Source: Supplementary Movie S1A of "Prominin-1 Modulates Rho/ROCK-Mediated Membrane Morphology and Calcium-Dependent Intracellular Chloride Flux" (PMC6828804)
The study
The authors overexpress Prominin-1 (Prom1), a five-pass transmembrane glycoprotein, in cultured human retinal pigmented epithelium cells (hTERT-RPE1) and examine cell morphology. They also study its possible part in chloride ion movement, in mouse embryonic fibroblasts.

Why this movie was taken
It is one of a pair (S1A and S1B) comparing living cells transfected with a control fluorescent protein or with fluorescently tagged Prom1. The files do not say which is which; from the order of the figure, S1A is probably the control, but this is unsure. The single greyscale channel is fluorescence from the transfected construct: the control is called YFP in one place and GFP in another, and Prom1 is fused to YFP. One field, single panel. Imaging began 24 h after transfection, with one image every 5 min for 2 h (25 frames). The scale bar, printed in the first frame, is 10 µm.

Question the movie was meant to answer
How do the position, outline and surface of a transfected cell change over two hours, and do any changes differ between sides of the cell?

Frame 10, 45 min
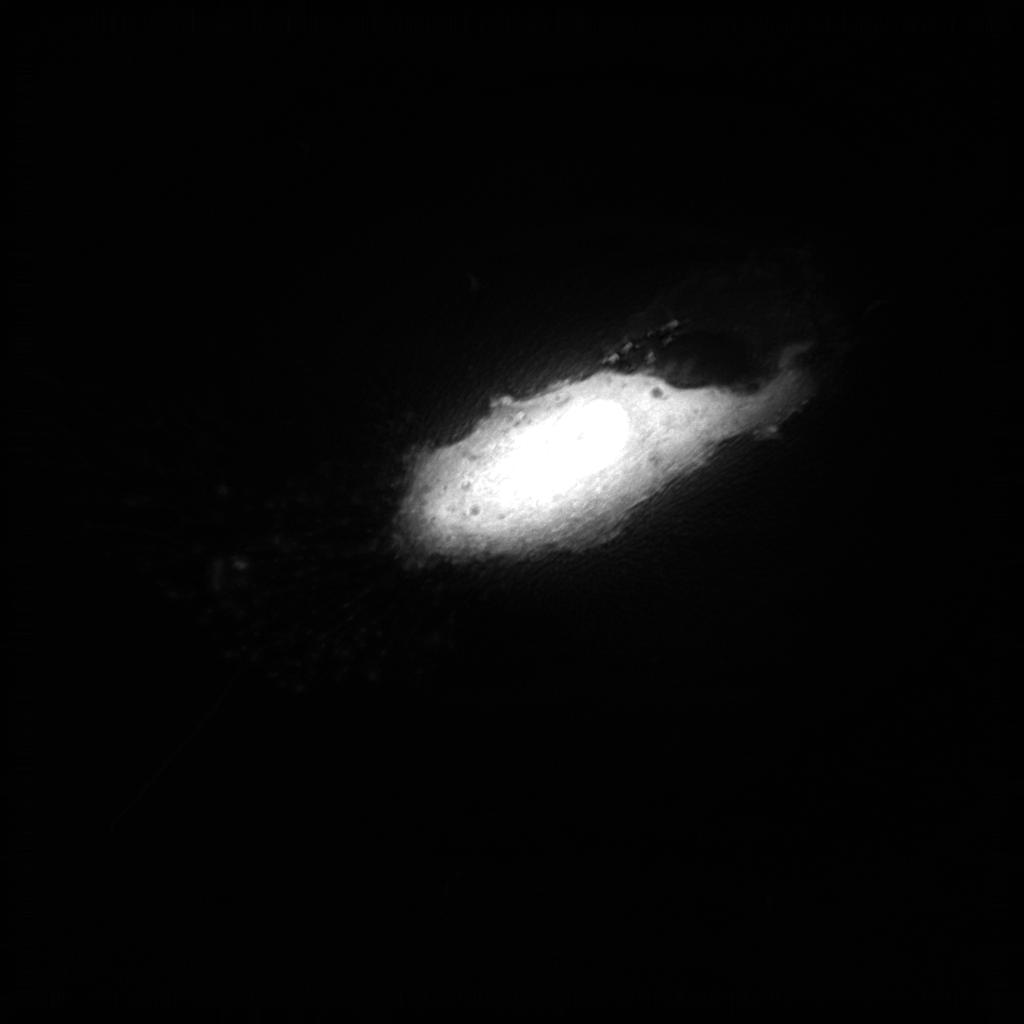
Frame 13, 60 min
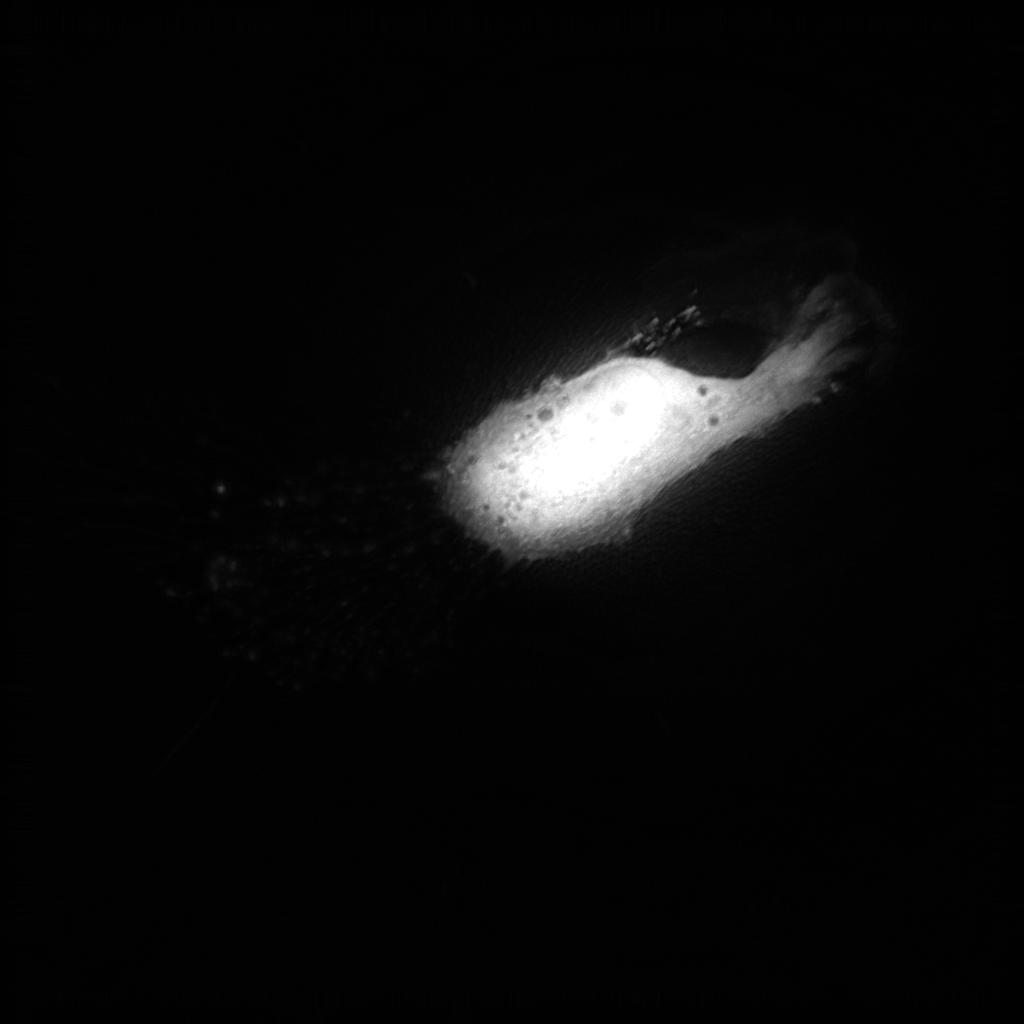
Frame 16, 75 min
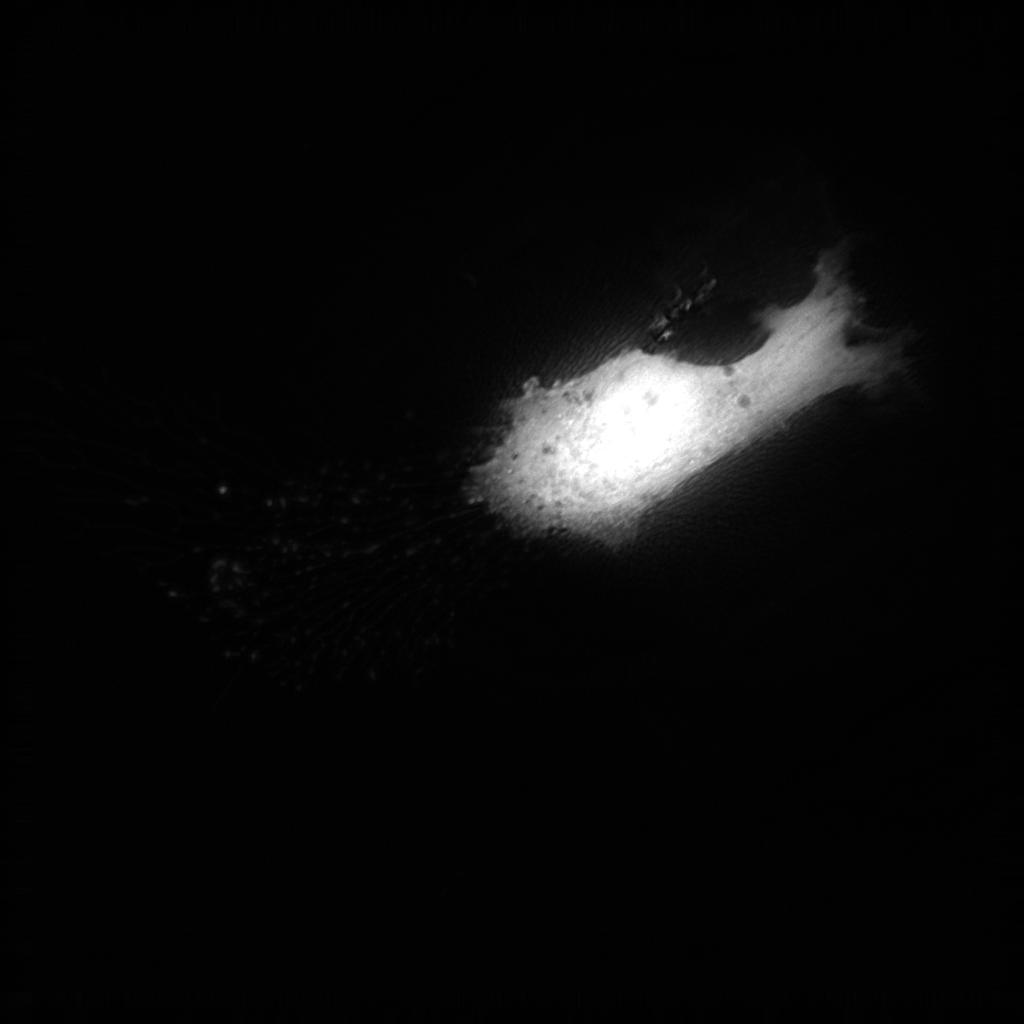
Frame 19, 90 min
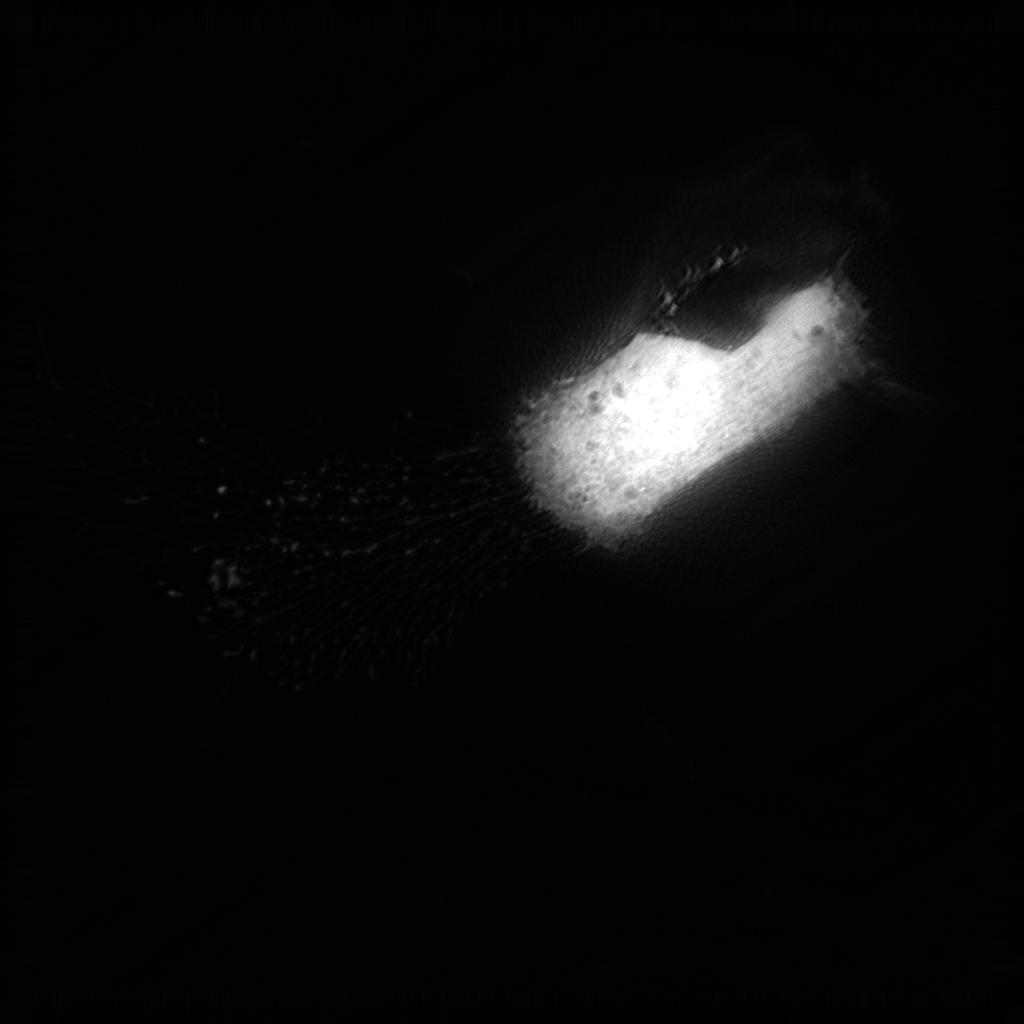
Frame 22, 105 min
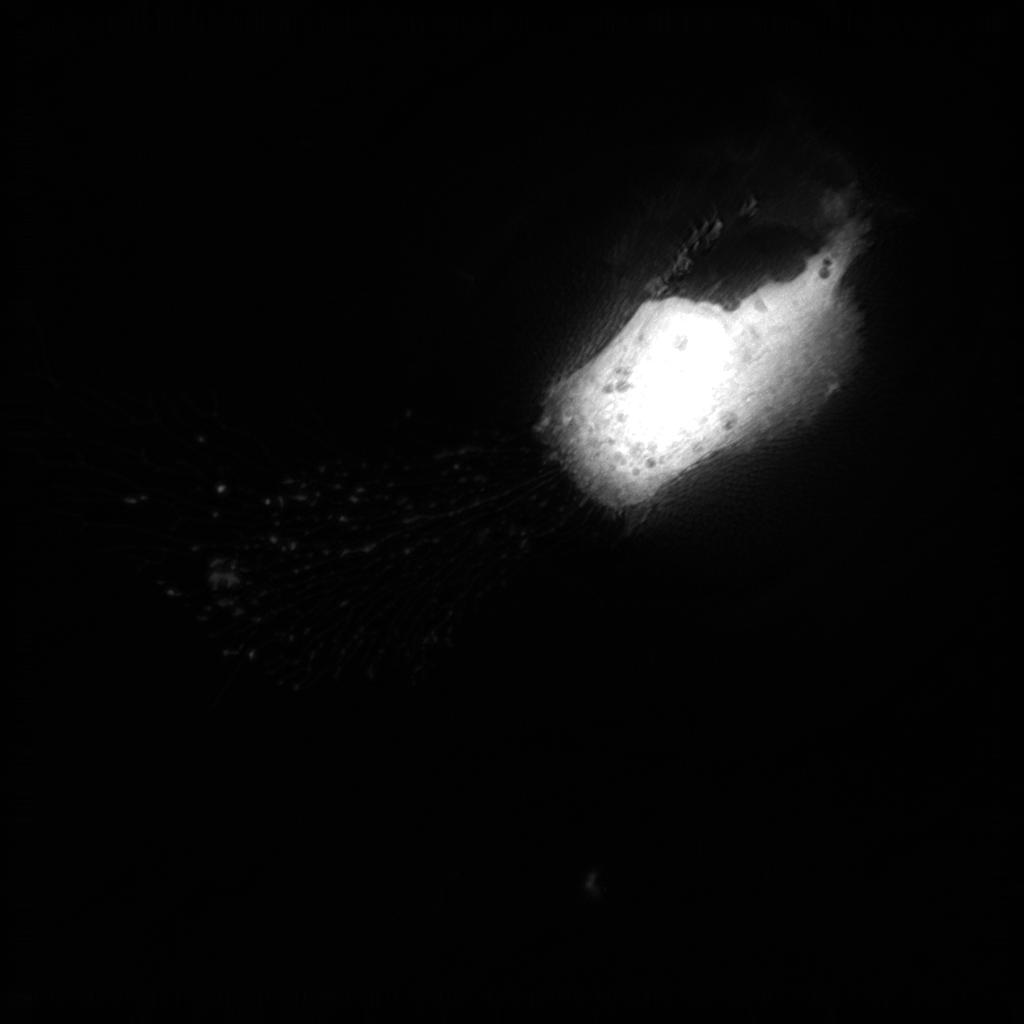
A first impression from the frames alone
A row of obliquely set, fairly regularly spaced membrane folds travels with the cell and stays rooted near the nuclear region. Seen: scattered bright and dark patches along this flank at 0-20 min become a compact herringbone-like band by about 60 min, then a longer row of separate teeth by 90-120 min. The base remains beside the convex body edge over the probable nucleus while both move many micrometres. The notes describe it as attached folds but do not explain its regularity or persistence. Inference: it could be a buckled dorsal membrane line where thin lamella meets thick body, a membrane store from the shortening cell, or a line of contact with an unlabelled neighbour. Ordinary ruffles usually turn over in minutes, so two hours of persistence would be unusual.

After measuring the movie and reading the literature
Small folds persist within a moving cell's sheet
In the one control cell filmed, a short band of small bright marks is seen in all 25 images over two hours and moves with the cell, but individual marks can be followed for only about five minutes, so it may be no more than a place where ordinary surface ruffles keep forming.

What cannot be tested comes first. There is one control RPE1 cell, one fluorescent channel and one image every five minutes. Nothing here shows actin, the upper surface, or unlabelled neighbours, and no single fold can be watched forming or vanishing.

The movie shows the cell in the control row of Fig. 1D, filled with soluble fluorescent protein. Brightened, the saturated body has a much fainter sheet on its upper side. From 60 min this side is about 2-6 times brighter than the opposite flank at 10-19 µm from the body; at 5 and 30 min it is no brighter than the left flank, so the early sheet cannot be separated from glow.

The band is real: bright commas with dark neighbours in 25 of 25 frames. It moves about 38 µm, less than the cell centroid (about 54 µm) but far more than the drift mark (about 2.6 µm). Halo texture beside the cell stays within 3 px, so the band is not fixed image pattern.

Several measurements go against the first reading. The band stays 21-28 µm from the bright centre but slips about 14 µm relative to it during frames 10-25, so it is only loosely rooted. Its length shows no steady growth. In only 3 of 16 frames are gaps more even than 95% of random placements, and the best period wanders from 2.3 to 4.9 µm. The slant grows with time, but the halo slants too and the images were deconvolved. Tooth pattern matches at 5 min (median 0.56; nulls 0.39-0.42), but little above null at 10-20 min (0.43-0.47; nulls 0.39-0.44). The place persists; the same teeth are not shown to.

One set of results goes against my own reading: matches stay slightly above both nulls to 45 min, and real and null ranges overlap at 5 min. A single deforming ridge is therefore not excluded.

The preferred explanation, inferred at about 55%, is a place of repeated ruffling on the inner sheet. The nearest paper opened, PMC5902610, shows dorsal ruffle waves moving in step with a protrusion or recurring at one spot; PMC4289068 shows them reappearing between nucleus and edge. What is left as new is one example in a control RPE1 cell, as a row of small teeth. An unlabelled neighbour could explain the dark oval and toothed line, but would have to travel with the cell.

The source text read does not describe the band. Interest is low. Faster imaging with an actin marker and transmitted light would decide.

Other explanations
1. One lasting, deforming set of buckled folds or a membrane store, about 15%. For: band in every frame; small residual match at 30-45 min. Against: near-null match from 10 min; no steady growth in length (18 µm at 0 min, 15 µm at 120 min). Not excluded.
2. Contact with an unlabelled neighbour above or below the sheet, about 17%. For: smooth dark oval beside the row; endothelial junction fingers have membrane folds (PMC13404086). Against: from 60 min the band lies inside, not at the edge of, the sheet; the neighbour would have to move about 38 µm with it. Not testable without transmitted light.
3. Debris or vesicles on the cell, about 6%. Against: marks change shape between frames. Not testable further.
4. Optical or deconvolution artefact as the whole band, about 4%. Against: halo texture stays still while the band moves. Slant and dark fringes may still be partly optical.
Remaining about 3%: none of these.

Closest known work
PMC5902610 (opened in part), nearest: dorsal ruffle waves in RAB35-overexpressing fibroblasts form at the rear of a protrusion and move in synchrony with it, or recur at one place about every 20 min. Same: ruffles holding a position behind an advancing protrusion. Left as new: only one example in a control RPE1 cell, as a short row of small teeth over 2 h, without an actin marker.
PMC4289068 (opened in part): circular dorsal ruffles bounded by nucleus and cell edge, reappearing at the same position; a spiral lasted about 70 min. Differs: rings and waves about 5 µm wide.
PMC11507850 (opened in part): review of ruffles; linear ruffles form within about 1 min and cycle.
PMC4581547 (opened in part): GFP-HAS3-induced dorsal ruffles by light and electron microscopy.
PMC13404086 (opened in part): folded endothelial cell junctions, the neighbour rival.
PMC8042924 (opened in part): Rac1-induced lamellar ruffles.
PMC4947187, PMC8110786, PMC5481797 (not opened): endothelial junctions; circular dorsal ruffles.
Nine searches made; a miss is not proof of absence.

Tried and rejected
Fixed-pattern noise as the whole band: rejected. Stage drift: about 2.6 µm against about 38 µm; the drift mark changes shape, so this is approximate. Regular spacing: not supported. Contact at the sheet's outer edge: not supported from 60 min. Same teeth over time: above nulls in median at 5 min only by a clear margin. Early pairs (frames 1-9) scored 0.49-0.78 at 5 min but had no nulls, so are not used. The first registration lacked nulls and is used only for shifts. Earlier draft said 24-26 µm from the centre and 3-7 times brighter; rechecking gave 21-28 µm and about 2-6 times. Missing and not possible here: second control cell, actin marker, 3D, transmitted light, faster frames.

